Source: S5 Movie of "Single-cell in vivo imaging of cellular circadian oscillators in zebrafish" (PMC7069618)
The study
The authors made a transgenic zebrafish, Tg(nr1d1:VNP), in which the promoter of the core clock gene nr1d1 drives a destabilised, nucleus-targeted Venus fluorescent protein (VNP). They use it to follow clock-gene expression in single cells of living larvae during development and under different lighting.

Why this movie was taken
It is one of six fish (LD fish 1) raised in 12 h light/12 h dark and imaged repeatedly in the pineal gland. Green is VNP; brighter nuclei mean more reporter. Seven two-photon image stacks of the same fish, taken from the dorsal side, sit side by side: left to right 3.5, 4.0, 4.5, 5.0, 5.5, 6.0 and 6.5 dpf (days postfertilization). Half-day ages are dusk (ZT12), whole-day ages dawn (ZT0). Playing the movie appears to step through depth (z-planes), not time; time runs across the panels. The direction of the depth steps, z-spacing and scale are not given. The stacks were computationally aligned, which probably explains the slanted black edges and blank areas. The fish was anaesthetised for each session and swam freely in between.

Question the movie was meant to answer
How does reporter signal in individual pineal cells compare between ages and between dawn and dusk, and do cells differ from one another?

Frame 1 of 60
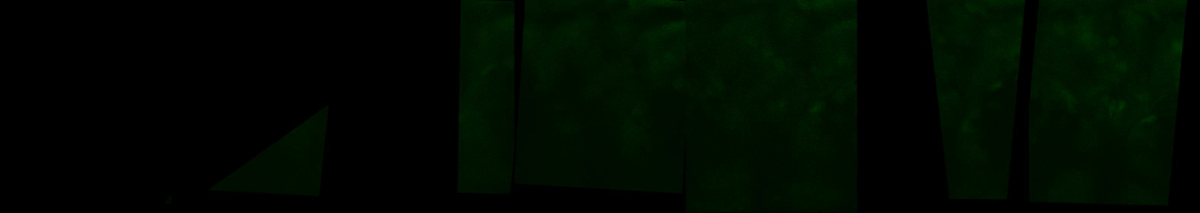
The pineal gland, under the roof of the larval head, is a light-sensing clock organ. In fish generally, its photoreceptor cells detect light directly and release melatonin at night under their own oscillator (PMC5147766). In each cell CLOCK/BMAL proteins switch on target genes, including nr1d1, whose product represses bmal1 and helps stabilise the loop. Here the nr1d1 promoter drives VNP into nuclei, and because VNP is destabilised, its level should follow recent promoter activity rather than accumulating for days, though with some lag for synthesis and maturation.

Seven dusk and dawn samples from one fish, 3.5 to 6.5 dpf, test whether individual cells raise and lower nr1d1 expression daily, whether the level shifts as the larva matures, and whether neighbours differ.

This opening plane shows no clear field of reporter-bright nuclei at any age. At 5.5, 6.0 and 6.5 dpf the tissue has only faint bodies, most distinct at 6.5 (dusk), some rounded and perhaps nuclei, others elongated; they could be weakly expressing cells or autofluorescence. The plane probably lies at the edge of the stack, outside most of the gland. Alignment has removed nearly all of 3.5 dpf and much of 4.0, 4.5 and 6.0, so absent signal there does not mean silent clocks, and dawn and dusk cannot yet be compared.

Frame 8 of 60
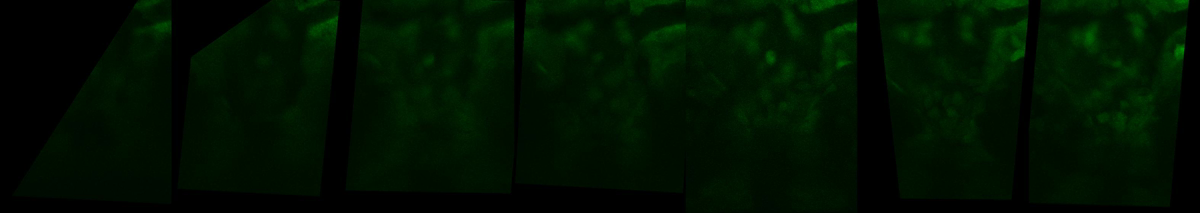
Reporter-expressing cells are coming into view as the planes move through the tissue: scattered rounded, nucleus-sized spots now stand out, most clearly at 5.5, 6.0 and 6.5 dpf. At 6.5 dpf some of the earlier vague patches resolve into a cluster of rounded bodies, which makes VNP-filled nuclei more likely for those. The gradual sharpening of single spots, such as one at 4.5 dpf, reflects focus, not promoter induction.

A similarly placed spot is faint at 4.0 and 5.0 dpf (dawn), clearer at 4.5 and strongest at 5.5 dpf (dusk). If it is the same cell, that would fit a daily swing on top of a developmental rise, but focus could differ between sessions. At 3.5 dpf alignment has cut away the place where this spot would lie, so that age cannot yet test the idea.

Neighbouring spots differ in brightness, hinting at unequal nr1d1 promoter activity. The curved bright band recurring at the same border is probably surrounding tissue, and the pineal itself is not yet clearly outlined.

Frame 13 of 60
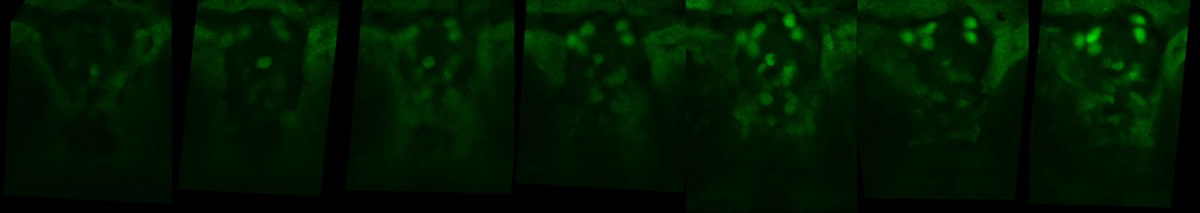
The pineal's VNP-expressing cells now probably lie in focus: bright nuclei sit in a darker compartment flanked by dimmer tissue that narrows like a funnel, recurring at most ages. They sharpen gradually over successive planes, as expected from focus rather than promoter induction.

A similar layout, with a central nucleus, a pair on one side and a cluster on the other, recurs especially from 5.0 dpf onward, suggesting that the same cells can be followed between sessions. Few nuclei stand out at 3.5 dpf, and more are bright by 5.5 and 6.5 dpf. The strongest nuclei are brighter at 5.0 dpf (dawn) than at 4.5 (dusk), although their number is about the same, so maturation may raise nr1d1 promoter output alongside any daily rhythm.

At 6.0 dpf (dawn), the paired nuclei stay bright while central and lower ones look weaker than at the adjacent dusks, hinting at cell-specific rhythms, though alignment could differ. The central nucleus at 4.0 dpf is now clearly visible, so part of its earlier faintness was focus. Even so, in its best plane so far it carries less VNP at 4.0 and 5.0 dpf (dawn) than at 4.5 and especially 5.5 (dusk), which keeps a dusk-high swing in this cell plausible.

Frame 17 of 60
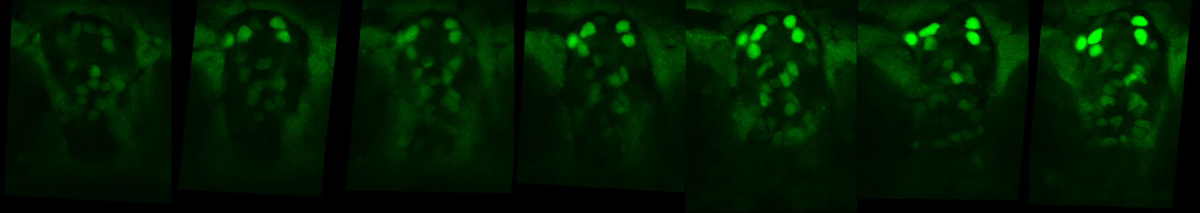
The pineal cells differ strongly in nr1d1 promoter output, and at this depth they seem to form two populations. A pair of nuclei on one side of the gland and a small cluster on the other carry the most VNP, while smaller or irregular nuclei in the centre are weaker. This pattern now extends back to 4.0 dpf, strengthening the case that individual cells can be tracked, and it could reflect different cell types.

The pair and cluster are brighter at 5.0 to 6.5 dpf than at 3.5, consistent with maturation. They do not follow a simple dusk-high rule: at 4.0 dpf (dawn) they slightly exceed 4.5 dpf (dusk). The tissue flanking the gland is also dimmer at 4.5 than at 4.0, however, so that difference could come from imaging. At 6.0 dpf (dawn) they stay bright while many central cells are dimmer than at both adjacent dusks, supporting cell-specific rhythms. From 5.5 dpf, near-saturation probably masks further differences.

More nuclei, though dim, now appear at 3.5 dpf, so their earlier scarcity was partly a matter of depth.

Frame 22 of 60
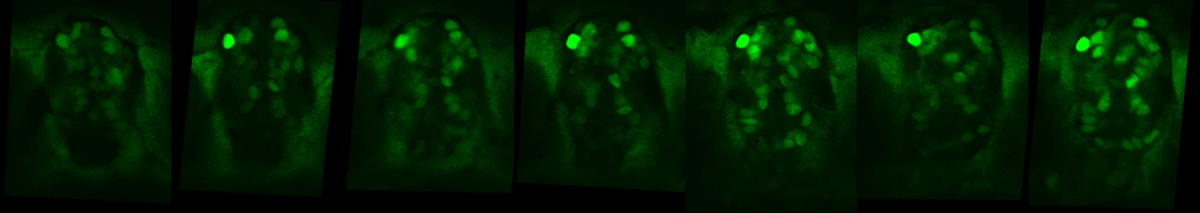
Most pineal cells at this depth appear to lower nr1d1 promoter output at dawn, while one cell at the gland's edge stays high. Many nuclei through the centre and far end carry more VNP at 5.5 and 6.5 dpf (dusk) than at 5.0 and 6.0 (dawn). Flanking tissue at 6.0 dpf is about as bright as at the neighbouring dusks, so weaker excitation alone is an unlikely explanation. At 4.5 dpf, too, the far end shows more nuclei, though dimly, than at 4.0 or 5.0, even though the flanking tissue is dimmer at 4.5. Only the strongest cells therefore exceed their 4.5 dpf level at 5.0.

The outermost nucleus of the bright cluster is now the strongest, or nearly so, at 4.0 to 6.5 dpf, even at dawn; saturation could hide a rhythm. Its former rivals, including the pair, fade as the planes leave them, which is depth, not repression.

Elongated nuclei around a darker centre at 5.5 and 6.5 dpf may be photoreceptors lining the pineal lumen.

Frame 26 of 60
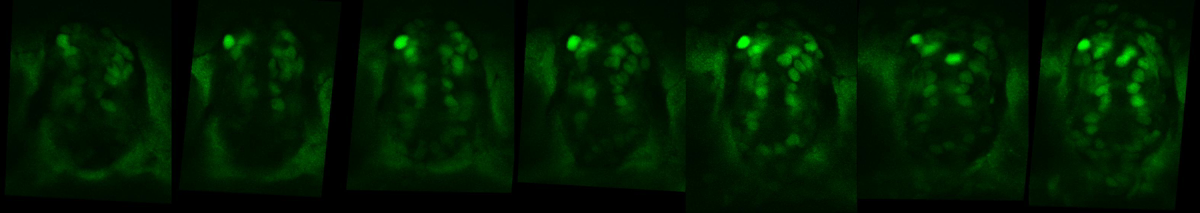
Most pineal cells still appear to carry less VNP at dawn in this new plane, but a second cell breaks the pattern. At 6.0 dpf (dawn), an inner nucleus near the bright cluster comes into focus about as bright as a similarly placed one at 6.5 dpf (dusk), while most nuclei around it are weaker than at 5.5 or 6.5. Uniformly dim imaging cannot easily explain such a mixture. If it is the same cell, its oscillator may peak later or swing less, or its nr1d1 promoter may simply be more active.

The dusk-dawn contrast looks smaller early on: 3.5 and 4.0 dpf show a similar dim group on one side, perhaps because reporter output is still low.

At 5.5 and 6.5 dpf, two columns of nuclei now flank a dark midline space, which strengthens the guess that photoreceptors line a lumen. The outermost nucleus fades at 6.0 dpf as the plane leaves it, which is not repression.

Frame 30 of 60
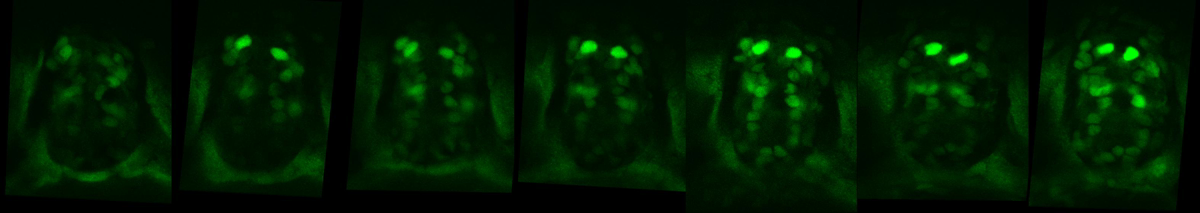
Two strongly expressing cells, facing each other across the midline near one end of the pineal, keep nr1d1 promoter output high at dawn while most neighbours sit lower. Their nuclei are among the brightest at 4.0, 5.0 and 6.0 dpf (dawn) as well as at 5.5 and 6.5 (dusk). The 6.0 dpf nucleus I singled out earlier therefore appears to belong to a recurring pair.

The similarly placed pair at 4.5 dpf (dusk) is weaker than at either adjacent dawn, even though many far-end cells carry more VNP at 4.5. These two oscillators may peak later than the rest. Tissue flanking the gland is also dimmer at 4.5, however, so weaker imaging in that session or a slight depth mismatch could produce the dip, and near-saturation would hide cycling at later ages. Maturation probably contributes too, since this position is much weaker at 3.5 dpf.

Elsewhere the dusk-high pattern holds: the paired columns and far-end arc are clearest at 5.5 and 6.5 dpf. At 5.5 they nearly close around the dark centre, consistent with cells lining a lumen.

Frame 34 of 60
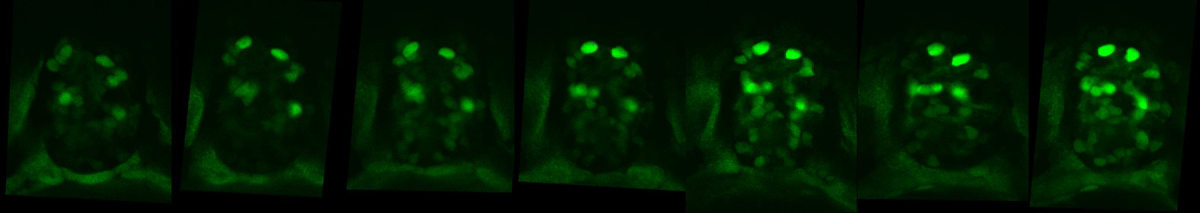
A second set of strong nr1d1-expressing cells comes into focus further inside the pineal: a small group on one side and a nucleus across the midline. They sharpen over successive planes, so this is depth, not induction. Similarly placed nuclei appear at every age, and at 6.0 dpf (dawn) they stay bright while cells toward the far end remain weaker than at 5.5 or 6.5 (dusk). High dawn output is therefore not peculiar to the end pair, and these cells may form a distinct type or phase group.

The end pair at 4.0 dpf is already leaving focus, so in this plane one of its nuclei is no brighter at 4.0 than at 4.5 dpf. Each nucleus peaks within a plane at these two ages, however, and at its best focus each is still about 15 to 20% weaker at 4.5 (dusk) than at 4.0 (dawn). Depth is then an unlikely cause of that dip. A later peak remains possible, but so does generally dimmer imaging at 4.5. A distinct but dimmer nucleus now appears at its position at 3.5 dpf, so part of its earlier faintness was focus.

At 5.5 dpf, nuclei now enter the dark midline space; if that was a lumen, it is probably closing off at this depth.

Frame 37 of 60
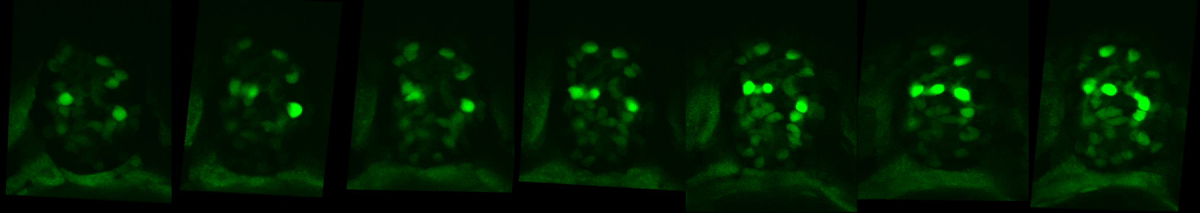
A second set of pineal cells now stands out for high nr1d1 promoter output, and neighbouring cells clearly differ. At 5.5 dpf the blurred inner group resolves into two intensely VNP-filled nuclei with a weaker one between them, beside several oval nuclei of only moderate signal. Such differences within one plane favour cell-specific promoter activity, perhaps reflecting cell type or phase.

Across the midline, a similarly placed nucleus is brighter at 4.0 dpf (dawn) than at 3.5 (dusk), and somewhat brighter than at 4.5 (dusk), whereas the opposite group at 4.0 stays dimmer and blurred. A later peak in that cell would fit, but unequal depth, tilt or dimmer imaging at 4.5 is also possible. At 6.0 dpf (dawn) the strong cells match adjacent dusks, though near-saturation could hide cycling; many far-end cells remain weaker.

The end pair fades at every age as the planes leave it, and its nuclei have now passed through focus at both 4.0 and 4.5 dpf. Its lower best-focus signal at 4.5 therefore stands, with its cause undecided between phase and imaging.

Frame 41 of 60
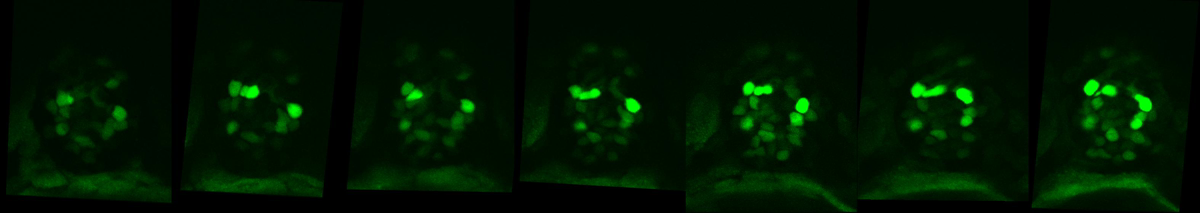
The strongest nr1d1-expressing cells now contrast most clearly with their dimmer neighbours, and the group beside the midline at 4.0 dpf (dawn) turns out to be strongly VNP-filled. Its dimness last time was therefore depth or tilt, not a low phase. The nucleus across the midline passed through focus a few planes earlier, so in their best planes so far both sides at 4.0 clearly exceed 3.5 and slightly exceed 4.5 (dusk). That weakens my suggestion of a later peak in one cell alone and extends it to the whole set. The true gap from 4.5 is uncertain, because 4.0 is already at the top of the display range and the 4.5 session may be dimmer overall.

From 5.0 to 6.5 dpf these cells stay near saturation at dawn and dusk alike, so cycling cannot be judged. Many weaker cells toward the far end still carry less VNP at 5.0 and 6.0 (dawn) than at 5.5 and 6.5 (dusk), keeping the dusk-high pattern.

At 6.5, thin extensions beside the strongest nuclei may be cell processes filled by VNP overflow from nuclei, though overlapping nuclei are possible.

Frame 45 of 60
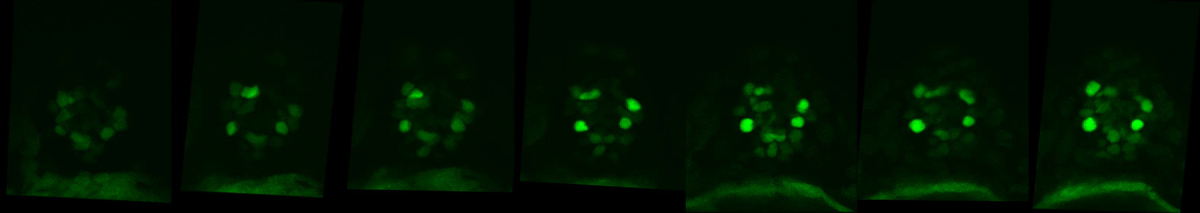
A third set of pineal cells with high nr1d1 promoter output now comes into focus: two rounded nuclei facing each other across the gland, beyond the previous strong group. They recur from 4.0 to 6.5 dpf, but no comparably strong pair appears at 3.5. At 6.0 dpf one of them sharpens while the earlier group dims and its partner starts to fade, as expected when planes pass through a slightly tilted gland.

The pair and its weaker neighbours behave differently across ages. The pair carries more VNP at 5.0 dpf (dawn) than at 4.5 (dusk), and stays high at 6.0, so maturation outweighs any dusk peak there. A weaker midline nucleus between them instead rises and falls: in this plane it is lower at 4.0, 5.0 and 6.0 dpf (dawn) than at the dusks on either side. If it is the same cell each time, this is a dusk-high swing that already shows at the younger ages, though in its best planes 4.5 and 5.0 are nearly equal.

The earlier group fades at 4.5 dpf as at the other ages. Faint nuclei occupy the middle of the ring, most evident at 5.5, so its darkness at dawn may partly reflect low reporter rather than a lumen.

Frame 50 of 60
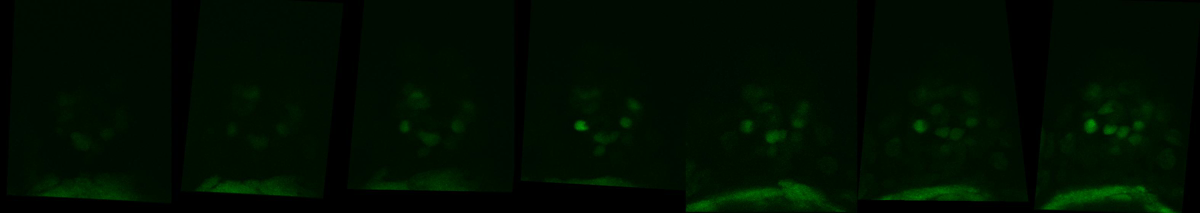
The planes are now leaving the strongest part of the pineal. VNP-filled nuclei dim together at every age while the neighbouring bright tissue persists, so this is depth, not repression.

The contrast between the facing pair and the midline nuclei still depends on age, but it is not a simple dawn-dusk switch. One pair member clearly outshines the midline nuclei at 5.0 and 6.0 dpf (dawn), but also at 6.5 (dusk), while its partner at 6.0 is only about as bright as they are. At 4.0 dpf (dawn) all of them are faint and nearly equal, at 4.5 and 5.5 (dusk) the groups are close, and at 3.5 a midline nucleus is at least as bright as the pair. A dusk-high swing in midline cells would contribute to this pattern, but so would the pair's rise with maturation and unequal depth. This plane alone therefore does not show that the pair peaks later.

One pair member looks brighter at 5.0 than at 5.5 here only because it came into focus slightly later at 5.0; in its best plane it is not brighter at 5.0.

At 6.5 dpf, a row of moderately expressing nuclei sharpens between the still stronger pair, with weaker counterparts at 6.0. These cells appear to occupy part of the ring's interior, so not all of it can be lumen.

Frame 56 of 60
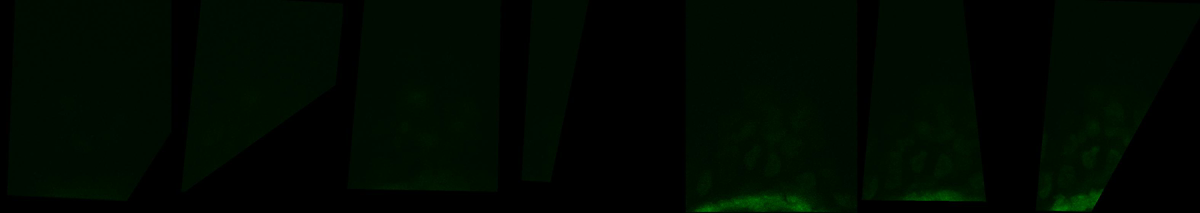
The planes are passing out of the pineal's strongly expressing core into a layer of different, weakly labelled cells. The facing pair and midline row dim gradually at fixed positions, as expected from depth rather than repression. As they fade at 5.5, 6.0 and 6.5 dpf, larger, paler bodies with their own outlines, already visible around the gland in earlier planes, come into focus across it. Their area, roughly one and a half times that of the compact VNP-filled nuclei, and their distinct edges argue against residual blur. A similar pale oval also shows briefly at 4.0 dpf. They probably belong to tissue covering the gland, such as skin: away from the gland the field has gone empty, as if the planes had left the head there. Low nr1d1 promoter output or autofluorescence could explain their signal. They look similarly faint at 5.5 (dusk) and 6.0 (dawn), so they show no obvious daily swing.

One pair member at 5.0 dpf (dawn) outlasts its counterpart at 5.5, which reflects its slightly later focus. By the end, alignment has removed the gland region at 5.0, so its absence there says nothing about expression.

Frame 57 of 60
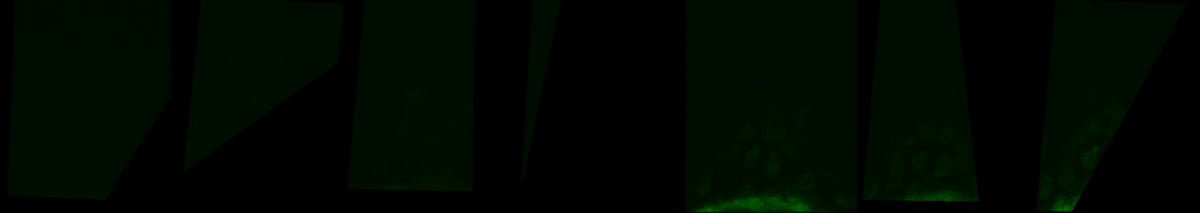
Little changes in the biology over this single step: the planes remain in the weakly labelled layer beyond the pineal's strongly expressing core. Its large oval bodies persist in similar places at 5.5, 6.0 and 6.5 dpf, as expected of real cells or large nuclei rather than noise. At 6.5 dpf, one body keeps a small brighter lobe at one end while its neighbours are cut away by alignment, so their loss is not a fall in nr1d1 promoter output.

At 4.5 dpf the clearest faint spots sit where nuclei of the strong core were fading a few planes earlier, so they are best read as its residual blur; fainter patches beside them might belong to the pale layer, but too weakly to tell. Almost nothing comparable shows at 3.5 dpf, which is also dusk. Rising reporter output with maturation could explain this, but the bright bordering tissue is weaker at these younger ages too, so depth or detection may contribute. The 6.0 dpf (dawn) bodies are not clearly weaker than those at 5.5 (dusk), leaving no evident daily swing here.

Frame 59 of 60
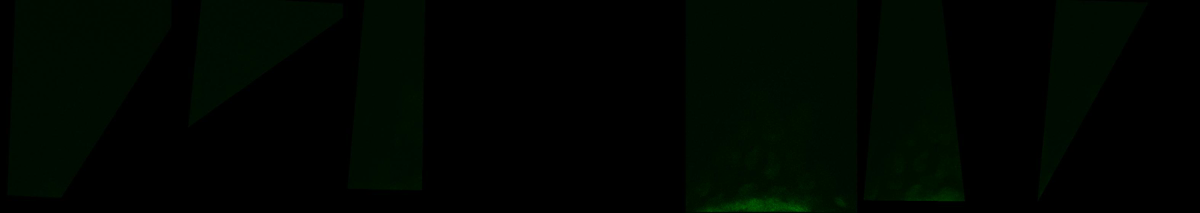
The planes are running out of the weakly labelled layer, and no cell shows a convincing change in nr1d1 promoter output. At 5.5 and 6.0 dpf, the oval bodies furthest from the bright bordering tissue blur and fade first, while those beside it keep their outlines and positions and the border itself stays bright. That order suggests a sloping or curved sheet of cells, probably skin or other tissue covering the pineal, being left gradually rather than losing reporter. The bodies at 5.5 (dusk) and 6.0 (dawn) fade alike, so a daily swing in this layer remains undetected, though signals this weak would hide a small one.

Alignment has removed almost all the 6.5 dpf bodies and the whole 5.0 dpf panel, so neither loss reflects repression. The faint signals at 3.5 to 4.5 dpf also dwindle, leaving maturation untestable here. The cell-to-cell and dusk-dawn differences therefore rest on the strongly labelled core seen earlier, not on these planes.

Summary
The zebrafish pineal is a light-sensing organ whose cells carry their own clocks. In general, CLOCK/BMAL drives nr1d1, whose product represses bmal1. Destabilised VNP reports recent nr1d1 promoter activity, with some lag.

The movie itself contains no elapsed time. It steps through seven stacks of one fish, from 3.5 to 6.5 dpf, so nuclei that appear and fade during playback are entering and leaving focus. Biological change lies only between ages.

At 3.5 dpf (dusk) most nuclei are dim. From 4.0 dpf a minority of cells carry much more VNP than their neighbours, and they stay bright at 5.0 and 6.0 (dawn) as well as at 5.5 and 6.5 (dusk). Many weaker cells in the centre and far end are brighter at 5.5 and 6.5 than at 5.0 and 6.0. The pattern fits maturation raising promoter output with a dusk-high swing on top, to different degrees in different cells. The last planes leave this core and enter weakly labelled tissue, probably covering the gland.

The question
The movie answers partly. Cell-to-cell differences are clear: frames 22, 34 and 45 show strong and weak nuclei side by side within single planes. A rise with age is well supported, most simply by comparing 3.5 with 5.5 and 6.5 dpf, all dusk. On the movie's 0 to 255 scale, about 11 nuclei exceed 100 at 3.5 dpf, against 55 at 5.5 and 6.5. A dusk-high rhythm in weaker cells is supported at later ages: only about 20 exceed 100 at 5.0 and 6.0 (dawn), although flanking tissue is not dimmer at 6.0 (frame 22). Earlier it rests on a few cells. A central nucleus peaks at 76, 85, 68, 127, 78 and 97 from 4.0 to 6.5 dpf, higher at every dusk. A midline nucleus (frame 45) behaves similarly, except that 4.5 and 5.0 are nearly equal at best focus.

One fish, two samples per day, near-saturation, imperfect depth matching and cropping prevent measurement of phase or amplitude. The file supplied for LD fish 2 is identical to this one, so it is no replicate. Frames 1 and 59 cannot be used for this comparison.

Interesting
1. Strong cells in this fish recur in roughly facing positions across the midline (frames 30 and 45). They could be a distinct cell type; the pineal contains rods, cones and projection neurons (PMC4958332). LD fish 3 shows unequal clusters rather than clean pairs, so symmetry may not be general, and identity is a guess. Co-labelling with opsin or other cell-type markers, in several fish, would test it.

2. Some strong cells stay high at dawn, and the end pair is about 15 to 20% weaker at 4.5 than at 4.0 dpf at best focus (around frames 31 and 32). Depth does not explain that, but flanking tissue is dimmer at 4.5 too, and the strongest cells of LD fish 3 show no such dip, so dimmer imaging may be the cause. A later peak therefore has low confidence. In a fish imaged hourly at 5.0 dpf, dim nuclei levelled off around mid-series while the brightest kept rising slightly, which could be phase or maturation. In one fish kept in constant darkness, output rose with age without falling at 6.0 dpf, as expected if light-dark cycles sustain the swing. Unsaturated imaging every few hours, with a constant reference nuclear marker, would separate phase, amplitude and depth.

3. Pale oval bodies beyond the core (frames 56 to 59) show no evident daily swing. They are probably covering cells such as skin, with little promoter activity or only autofluorescence. Confidence is moderate for position and low for identity. Non-transgenic siblings and a membrane marker would distinguish these.

